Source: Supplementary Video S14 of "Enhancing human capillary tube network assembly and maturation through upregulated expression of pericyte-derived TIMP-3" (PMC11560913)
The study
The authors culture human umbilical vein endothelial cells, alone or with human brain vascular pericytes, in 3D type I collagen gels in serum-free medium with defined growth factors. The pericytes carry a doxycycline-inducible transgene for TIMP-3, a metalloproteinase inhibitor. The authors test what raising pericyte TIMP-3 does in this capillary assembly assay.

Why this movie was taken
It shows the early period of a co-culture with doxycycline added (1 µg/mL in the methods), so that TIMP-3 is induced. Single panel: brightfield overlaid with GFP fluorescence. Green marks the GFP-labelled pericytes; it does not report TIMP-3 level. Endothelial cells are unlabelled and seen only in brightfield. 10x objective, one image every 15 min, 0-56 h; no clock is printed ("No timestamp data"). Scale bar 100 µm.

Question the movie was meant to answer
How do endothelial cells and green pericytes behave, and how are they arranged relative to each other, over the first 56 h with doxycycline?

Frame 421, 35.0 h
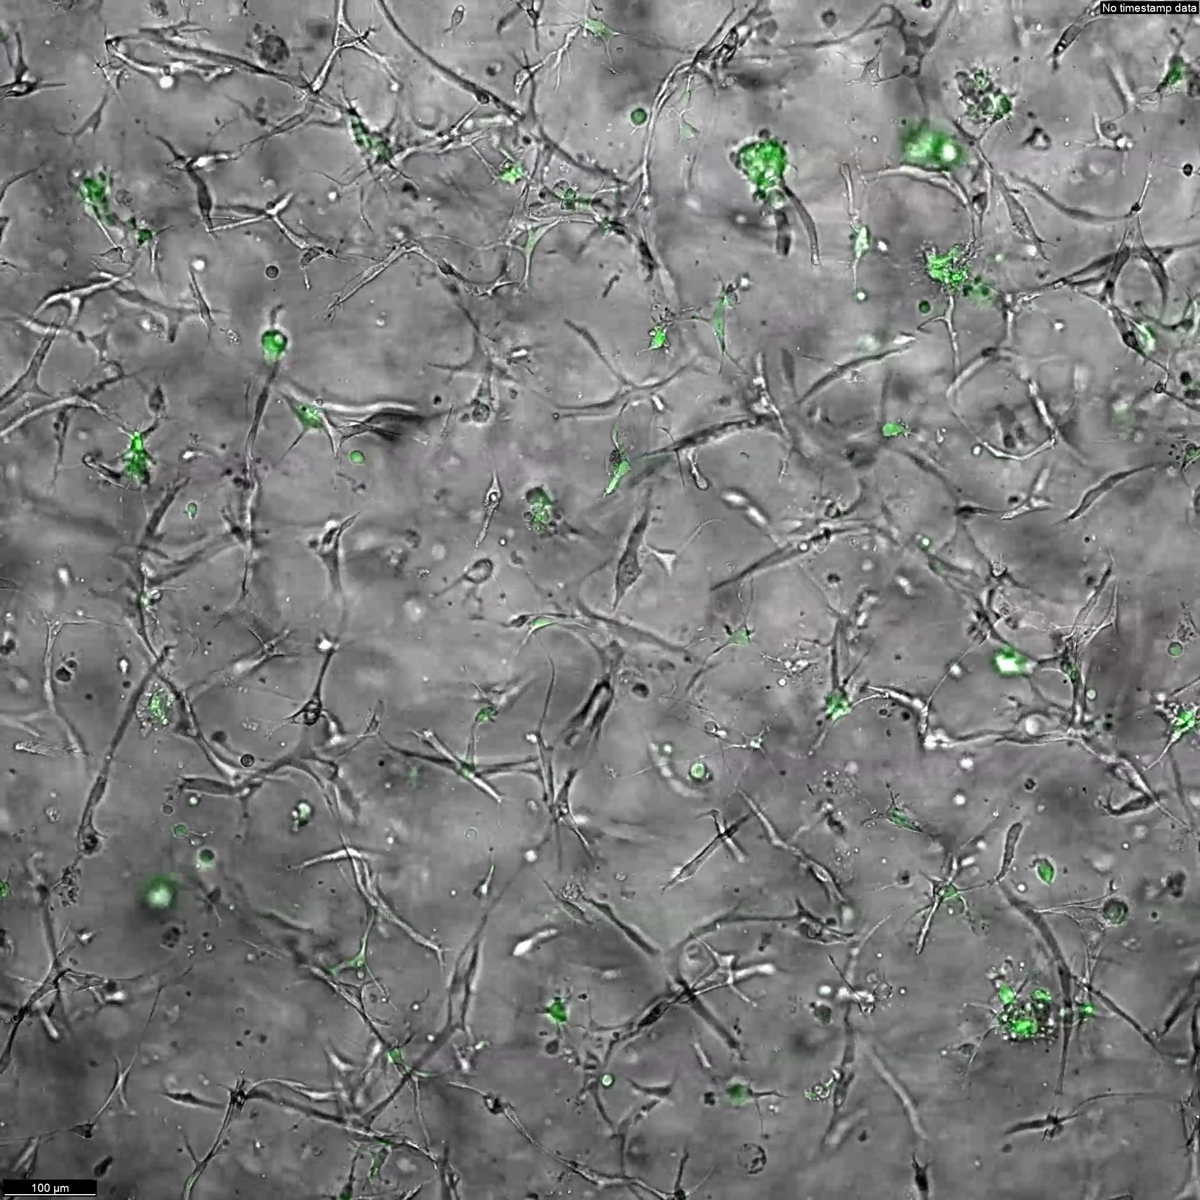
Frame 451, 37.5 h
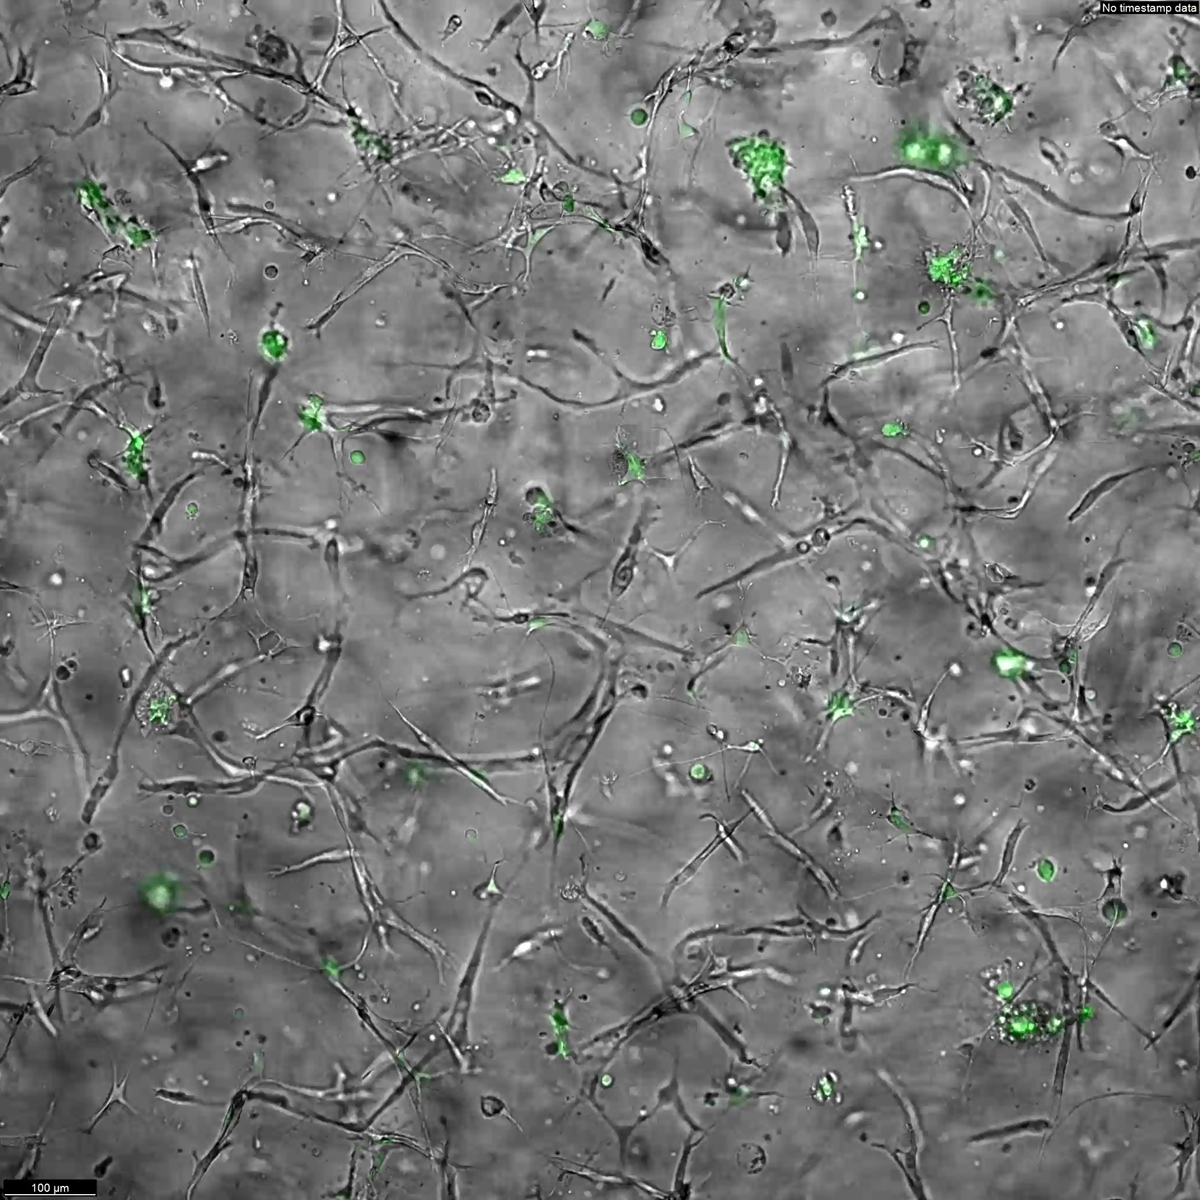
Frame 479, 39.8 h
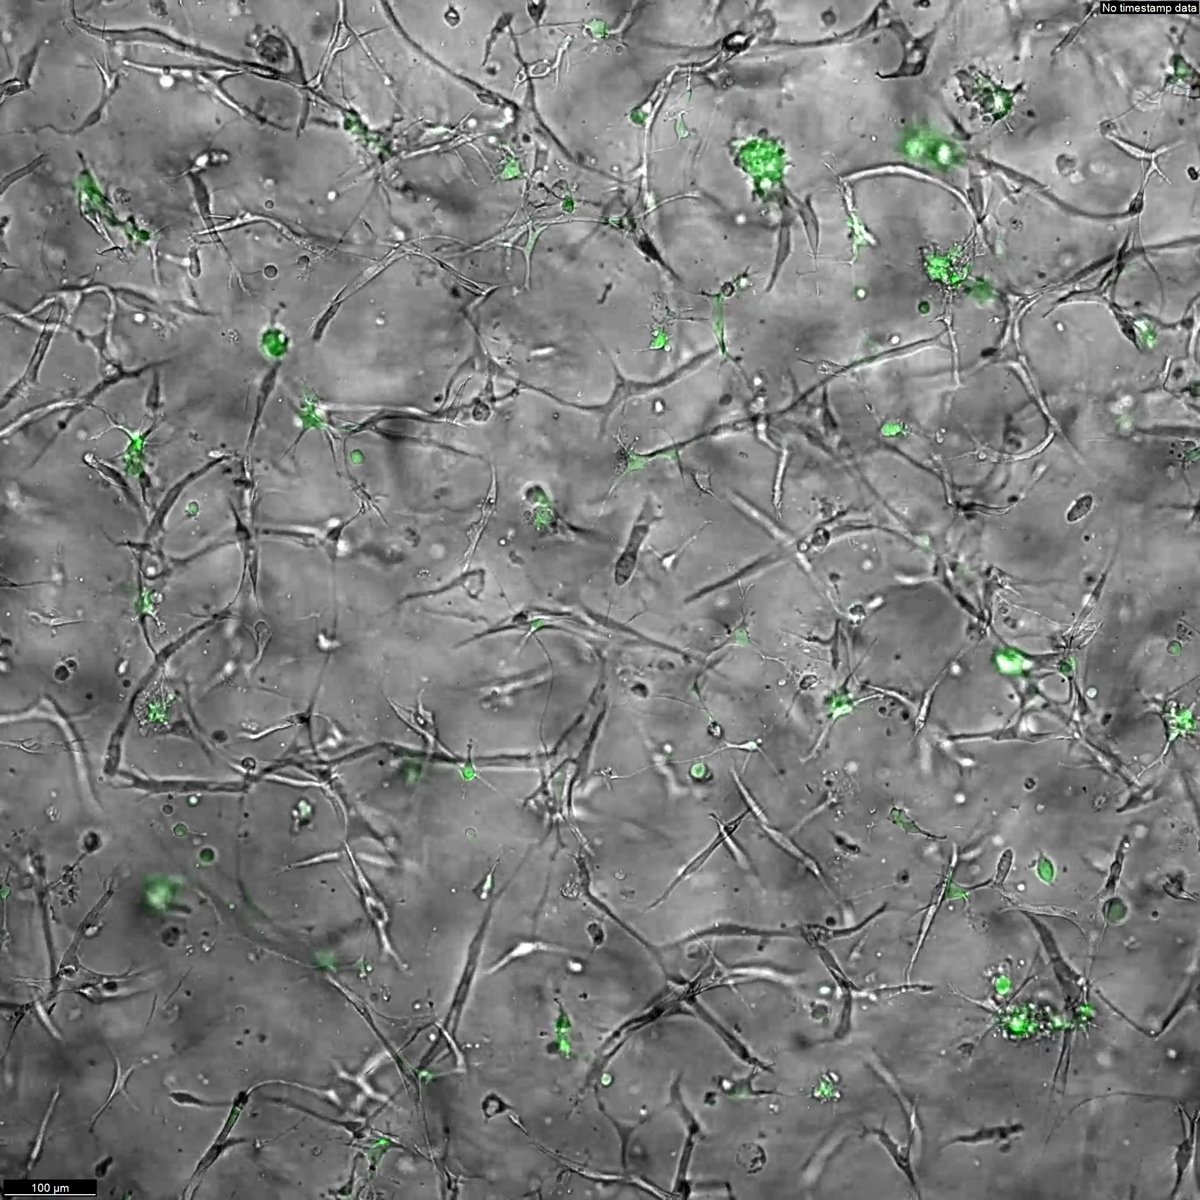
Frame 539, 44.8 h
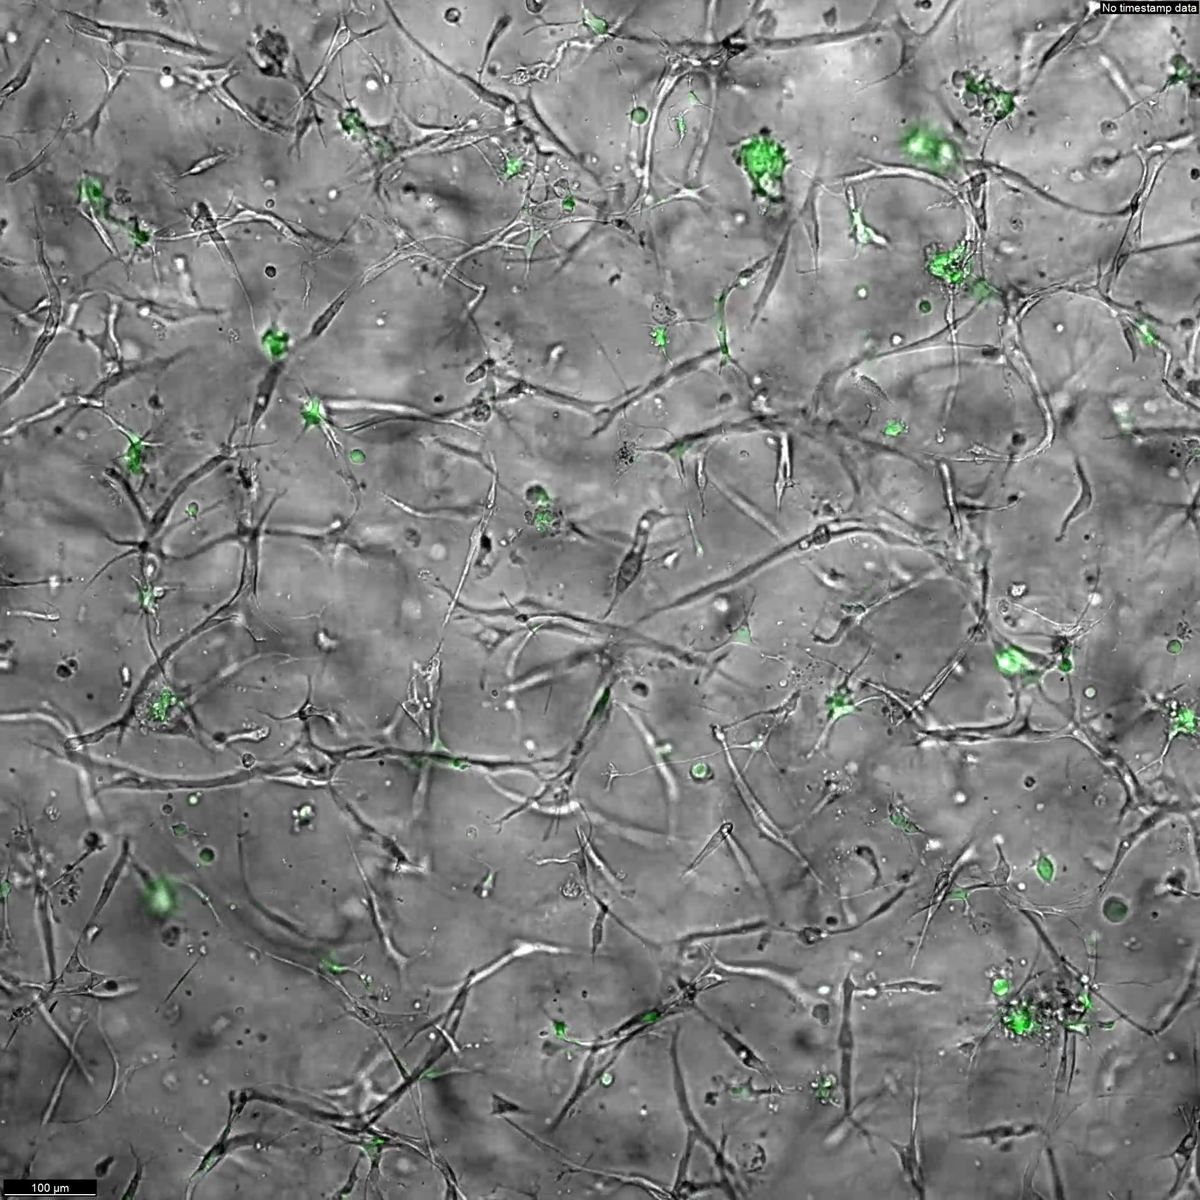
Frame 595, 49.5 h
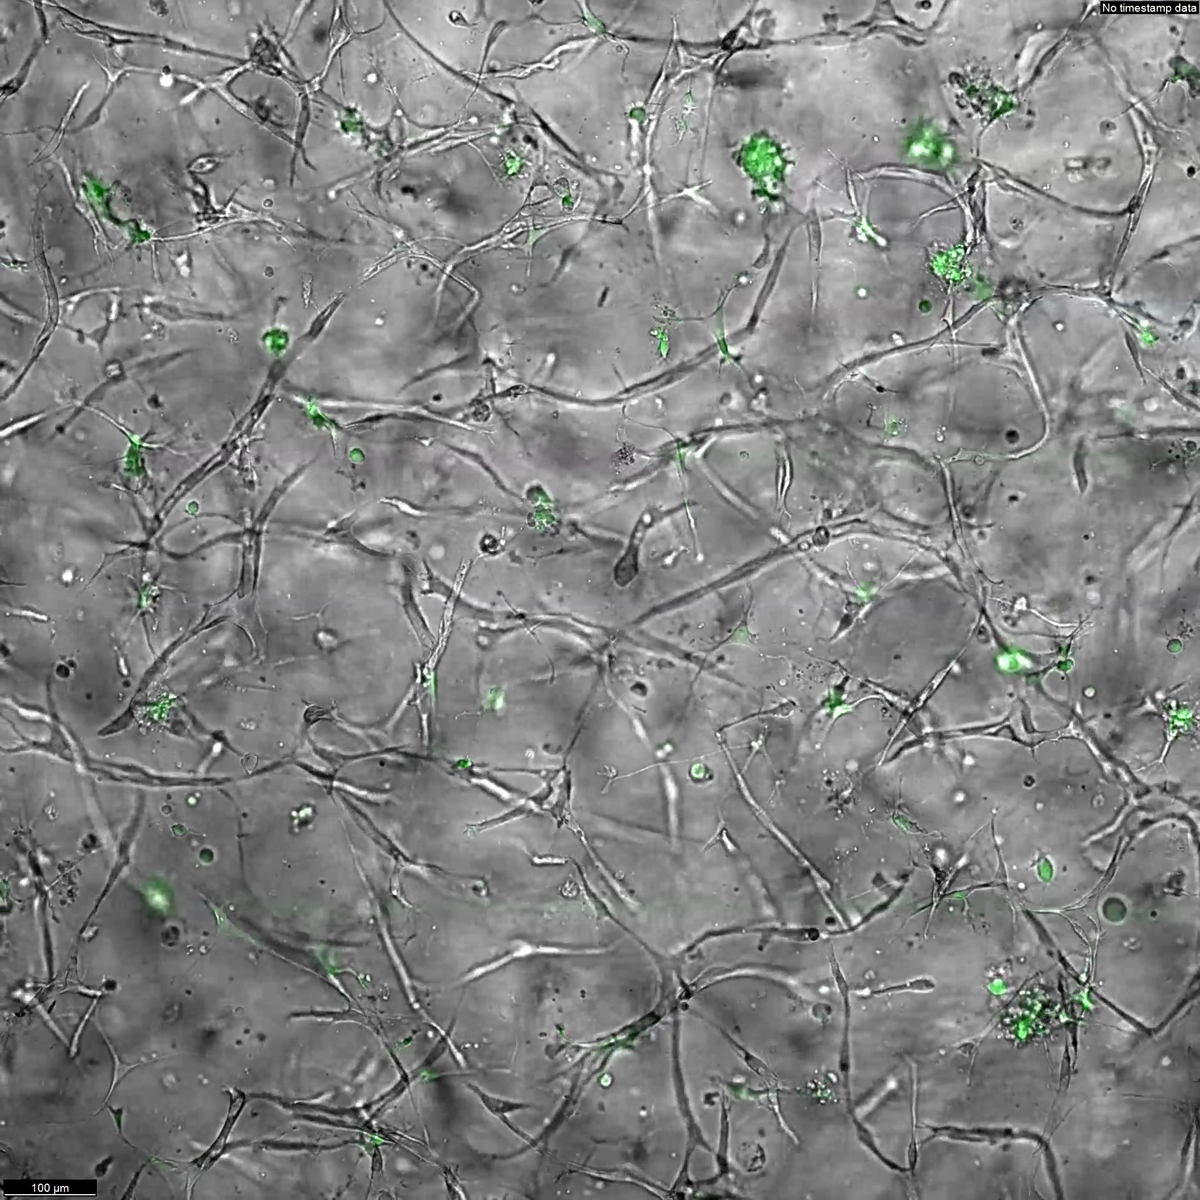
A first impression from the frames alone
A second lasting pericyte-cord association, longer than the one in the notes. Seen: a small GFP-bearing pericyte sits at the corner of an oval endothelial loop at about 33.6 h. It is still at or along the same cord at 37.5, 41.6, 44.8, 49.5 and 56 h, while the loop is rebuilt around it. The notes credit only one lasting alignment (about 45.5-56 h). Inference: with TIMP-3 induced, the rare pericytes that engage a cord may hold on firmly. A recruitment defect would then lie in reaching cords rather than in staying on them.

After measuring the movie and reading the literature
A pericyte stays put as a cord arrives
One green pericyte stays beside an endothelial cord for over 22 hours, but green signal was at that spot before the cord arrived; in this one TIMP-3-inducing field, green objects near cords were lost less often after 33 hours than in the one control field, and whether they grip the cord or simply move less is not settled.

Contact between pericyte and cord, TIMP-3 causation and arrival rate are untested and cannot be settled from one plane in one field per condition.

The local observation is real. One green object stays within about 8 px, roughly 9 µm, for 22.5 h, beside an endothelial strand while the neighbouring loop is rebuilt. Its history differs from the first reading. Blurred GFP is already at the same position at time zero, nearly disappears at 9-24 h, and returns without visible sideways movement. Endothelial cells reach it at 24-26.5 h. The likeliest account is that the cord came to a nearly stationary pericyte; that it is one cell throughout is inferred.

Do such objects stay longer near cords when TIMP-3 is induced? I scored line-like brightfield texture around each GFP object and followed it. With clumps removed, 18 of 28 near-cord objects lasted from 33.5 to 56 h with doxycycline, against 4 of 24 without (p=0.001); at a lower threshold, 17 of 31 against 9 of 36 (p=0.023). This agrees with part of the first reader's inference and would have refuted it had the control stayed longer.

Holding by the cord itself is less secure. Within the doxycycline movie, near against far is 18 of 28 against 5 of 13 (Fisher p=0.18, rank test p=0.012) at one threshold and 17 of 31 against 12 of 18 (p=0.55) at the other. Low movement everywhere would serve as well. Large objects last longer, so size and clumping matter, and a lost track may mean dimming or defocus.

Other results count against a simple effect. From 15 to 33 h the movies hardly differ: 33 of 56 against 22 of 44. In the late movies from 74 h, 22 of 65 against 21 of 90 persist, or 18 of 52 against 20 of 72. Image autocorrelation favours greater stability with doxycycline in both pairs, 0.76 against 0.45 and 0.64 against 0.31 at 20 h.

The paper plots more pericytes on tubes with doxycycline at 120 h, which conflicts with a lasting recruitment defect, and reports no dwell times. The same group's review says pericyte motility here is blocked by GM6001, so lower movement under induced TIMP-3 would be a new case of a known kind.

Verdict: observation confirmed; long stay near cords is supported by one field per arm; firm grip and the TIMP-3 cause remain open. Replicate tracking, transgene-free pericytes with doxycycline, and z-stacks would decide.

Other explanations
1. Firm holding of cords (first reader), about 30% as a contributor. For: 18/28 versus 4/24 near cords; doxycycline-by-cord interaction 1.35 [0.04, 3.08] at threshold 25. Against: interaction 0.45 [-0.55, 1.52] at threshold 15; no near/far difference there; GFP present before the cord for the named cell.
2. General low pericyte movement, on or off cords, about 45%. For: far objects persist at threshold 15, 12/18 versus 3/11; image autocorrelation at 20 h 0.76 versus 0.45. Against: far 5/13 versus 2/6 (p=1) at threshold 25; no early difference (15-33 h).
3. Field, clump, seeding, brightness or focus differences, about 40%; can act alone or with the others. For: one field per arm; object size predicts persistence in every fit; 8 of 8 large S14 objects are static. Against: the near-cord contrast survives removal of objects over 600 px.
4. Projection overlap for the named cell, about 25%: early GFP is blurred; a strand running to the body argues against.
5. A second cell arriving at about 26 h, about 15%: GFP rises then, but no incoming track is seen.
6. A dying cell unable to move, about 20%: ends compact, but keeps GFP and a process.

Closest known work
Nearest opened: PMC9441561, review from the same group. Same: these co-cultures; pericytes move up and down tubes and sometimes switch tubes; pericyte motility is described as an invasion response that GM6001 completely blocks. Differs: added inhibitor, not induced pericyte TIMP-3; no dwell times in the passages read. Left as new: a single-field count of late persistence near cords with and without TIMP-3 induction.
PMC11219904 (opened by keyword): movies of pericyte recruitment, little movement of coronary smooth muscle cells; no TIMP-3 induction in the passages read.
PMC11560913 (source, opened): suggests blocked invasion, does not measure it.
PMC2362728 (abstract only, not opened): states TIMP-1, -2 or -3 overexpression inhibits smooth muscle invasion; not pericytes.

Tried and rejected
Drift or duplicate frames as cause of stability: rejected. Random-coincidence same-place rate 0-0.03.
Measurements against a TIMP-3 effect: at 15-33 h persistence hardly differs, S14 45/78, 33/56, 25/46 versus S13 31/59, 22/44, 14/30; near cords 14/30 versus 15/34 and 13/35 versus 17/34. Late movies from 74 h: S10 22/65 and 18/52 versus S9 21/90 and 20/72; from 92 h at threshold 40, same-place 14/35 versus 16/60.
For: from 92 h tracked 21/49 and 19/35 versus 22/83 and 19/60; 20 h autocorrelation 0.64 versus 0.31.
My earlier claim that staying is unrelated to cords was too strong: before clump removal, static S14 objects were 26/36 near and 5/13 far (p=0.045). That weakens after clump removal and disappears at threshold 15.
Cord score control: target 98th percentile of random points; isolated round cells 10th, 42nd and 64th. The score measures nearby line texture, not contact. A check returned no output and was rerun in parts.

